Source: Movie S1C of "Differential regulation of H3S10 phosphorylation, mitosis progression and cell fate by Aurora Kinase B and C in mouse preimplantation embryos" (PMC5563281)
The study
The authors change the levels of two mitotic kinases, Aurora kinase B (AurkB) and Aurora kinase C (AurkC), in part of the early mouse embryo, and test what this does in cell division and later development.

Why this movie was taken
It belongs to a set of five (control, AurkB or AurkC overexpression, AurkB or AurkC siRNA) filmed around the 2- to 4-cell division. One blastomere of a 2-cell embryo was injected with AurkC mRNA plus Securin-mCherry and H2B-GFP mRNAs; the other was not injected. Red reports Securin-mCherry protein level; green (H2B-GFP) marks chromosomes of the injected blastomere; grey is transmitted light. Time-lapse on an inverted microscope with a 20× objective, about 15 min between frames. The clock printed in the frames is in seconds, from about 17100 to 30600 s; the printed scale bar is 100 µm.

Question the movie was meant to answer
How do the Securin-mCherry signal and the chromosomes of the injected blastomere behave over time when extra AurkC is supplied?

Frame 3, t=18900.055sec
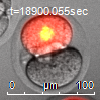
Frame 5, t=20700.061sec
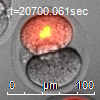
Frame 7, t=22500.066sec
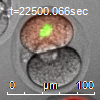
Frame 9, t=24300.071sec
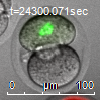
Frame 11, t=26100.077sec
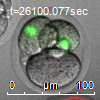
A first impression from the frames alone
Securin is lost at a near-constant rate, and chromosomes separate only when the pool is exhausted, so reporter dose may set anaphase time. Securin-mCherry runs at about 80, 60, 40, 20 and 6% of its interphase level at successive 15-min steps, closer to a straight line than to an exponential. A straight line is what a saturated degradation machine would give (APC/C or proteasome swamped by an excess of injected plus endogenous substrate). Chromatin is still one mass at 20% and two separated sets only after about 6%. If destruction is saturated, mitotic length would grow with the amount of injected securin, independently of AurkC, which would confound comparison between the movies. The straight line and the late separation are seen; saturation and the dose effect are inference. Early values may be compressed near the top of the display range.

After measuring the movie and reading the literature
Securin falls almost linearly before chromosomes split
In three of three filmed mouse embryo cells that divided, a glowing securin reporter faded at a nearly steady rate and chromosomes were still together when only 2-5% was left, but whether an overloaded destruction machine or the injected amount sets the timing could not be tested.

Securin holds back separase, the enzyme that lets sister chromosomes part. The first reader proposed that injected securin is lost at a constant rate, that chromosomes part only when it is exhausted, and that dose may therefore set timing. The dose idea could not be tested: there is no titration, starting levels are clipped, and no comparable reporter-free movie exists.

The two visible parts hold up. In the AurkC movie red is clipped in frames 1-4. On unclipped pixels in frames 5-8 the signal above floor is 122, 92, 59 and 26, without detectable curvature. Over frames 4-9 a line misses by 2.1%, an exponential by 9.1%. A neighbouring embryo keeps its red. A line beats an exponential in 4 of 5 securin movies; the AurkB movie is the exception, slowing towards a plateau, and the siAurkC movie does not separate a line from a logistic curve.

Chromatin is still one mass at 2-5% signal in 3 of 3 movies that divide; two masses are resolved in the next frame in two, while in the third the chromatin is out of focus. Two movies that stay red do not divide. Timing is known only to 15 minutes.

The cause is not shown. A saturated machine gives a line, but so can APC/C activity rising as substrate falls. One such ramped curve loses to the line in two movies, ties in one and wins in one. Slopes differ between cells, so a ceiling would not be fixed; with one embryo per treatment this says nothing about Aurora level. A display exponent near 2 could fake the line.

Published evidence on dose points both ways. Controls need 166 minutes from envelope breakdown to separation, against medians of 57 and 76.5 in another study's 2-cell embryos. Yet control injected cells divide before or after their uninjected sister equally often (Fig S1D). Raising cyclin A2 in zygotes did not delay onset of cyclin B1 loss.

The paper plots averaged curves (Figs 1G and 2B) and says control chromosomes part at 20-30% of initial securin; the one control movie shows about 5%, or 10% without floor subtraction. Background handling or averaging could explain this.

That excess securin must be cleared first, and may overwhelm the APC/C, is already argued for mouse oocytes (PMC8280194). What remains is a modest per-cell observation, and a reason to run a reporter titration.

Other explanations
1. Saturated APC/C or proteasome: favoured by line over ramp in 2 of 4 near-straight movies, tied in 1, against in 1. About 40%.
2. First-order destruction with rising APC/C activity: favoured in S1D, not excluded elsewhere because only one ramp form was fitted; PMC4647693 uses linearly rising activity as its approximation. About 40%; may combine with 1.
3. Display artefact (clipping, black level, gamma): early frames are unusable, but unclipped frames 5-8 are straight; a display exponent near 2 would be needed. About 15%.
4. Bleaching: neighbours keep their red in S1C and S1A; rejected there, not tested in the others.
5. Reporter dose sets anaphase time (untested). FOR: controls take 166 min from envelope breakdown to separation, against medians of 57 and 76.5 min in 2-cell embryos with cyclin reporters (PMC5575289) and about 63 in PMC10965688 (printed as %, presumably min). AGAINST: control injected cells divide before or after their uninjected sister about 50:50 (Fig S1D), and different laboratories, imaging and 15 min sampling differ. Lengthening of all groups: about 40%; explaining differences between groups: about 15-20%.

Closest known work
Nearest: PMC8280194 (opened, passages): in mouse oocyte meiosis I securin exceeds separase and exceeds what can be removed in metaphase alone; a slower-destroyed securin delays or blocks exit, partly depending on its level; separase acts only in the last 20-30 min. Same: excess securin cleared first, possible APC/C overload. Differs: meiosis and mutant securin, not 2-cell mitosis.
PMC10965688 (opened, passages): tagged securin in 2-cell embryos falls right after envelope breakdown; averages only in the passages read.
PMC5575289 (opened, passages): short second mitosis; raising cyclin A2 in zygotes did not delay the onset of cyclin B1 loss, which speaks against easy substrate competition.
PMC4647693 (opened, passages): yeast and model; ramped or constant APC/C activity; extra Clb5 did not significantly delay securin-2A loss, also against easy competition.
Left as new: only the per-cell near-straight decline in 2-cell blastomeres.

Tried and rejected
Whole-cytoplasm red in frames 1-5: clipped, replaced by dark pixels. Bleaching: rejected in S1C and S1A. Frame 15 as a red floor: rejected. Dose test from starting levels across movies: not possible. Exponential with free floor: becomes a line in S1C and S1A, has slightly lower rms than the line in S1D and S1E but not lower AICc. Against the straight line: S1B is better fitted by the exponential (AICc 36.1 against 39.3) and best with a floor near 51% (29.9); S1D prefers the ramp; S1E does not separate line from logistic (both 29.2). S1D steps are uneven (5 to 25%), and S1A has one small step of 4%. S2: long mitosis without securin reporter, but carries AurkC-KD by the movie legend, so no dose control.

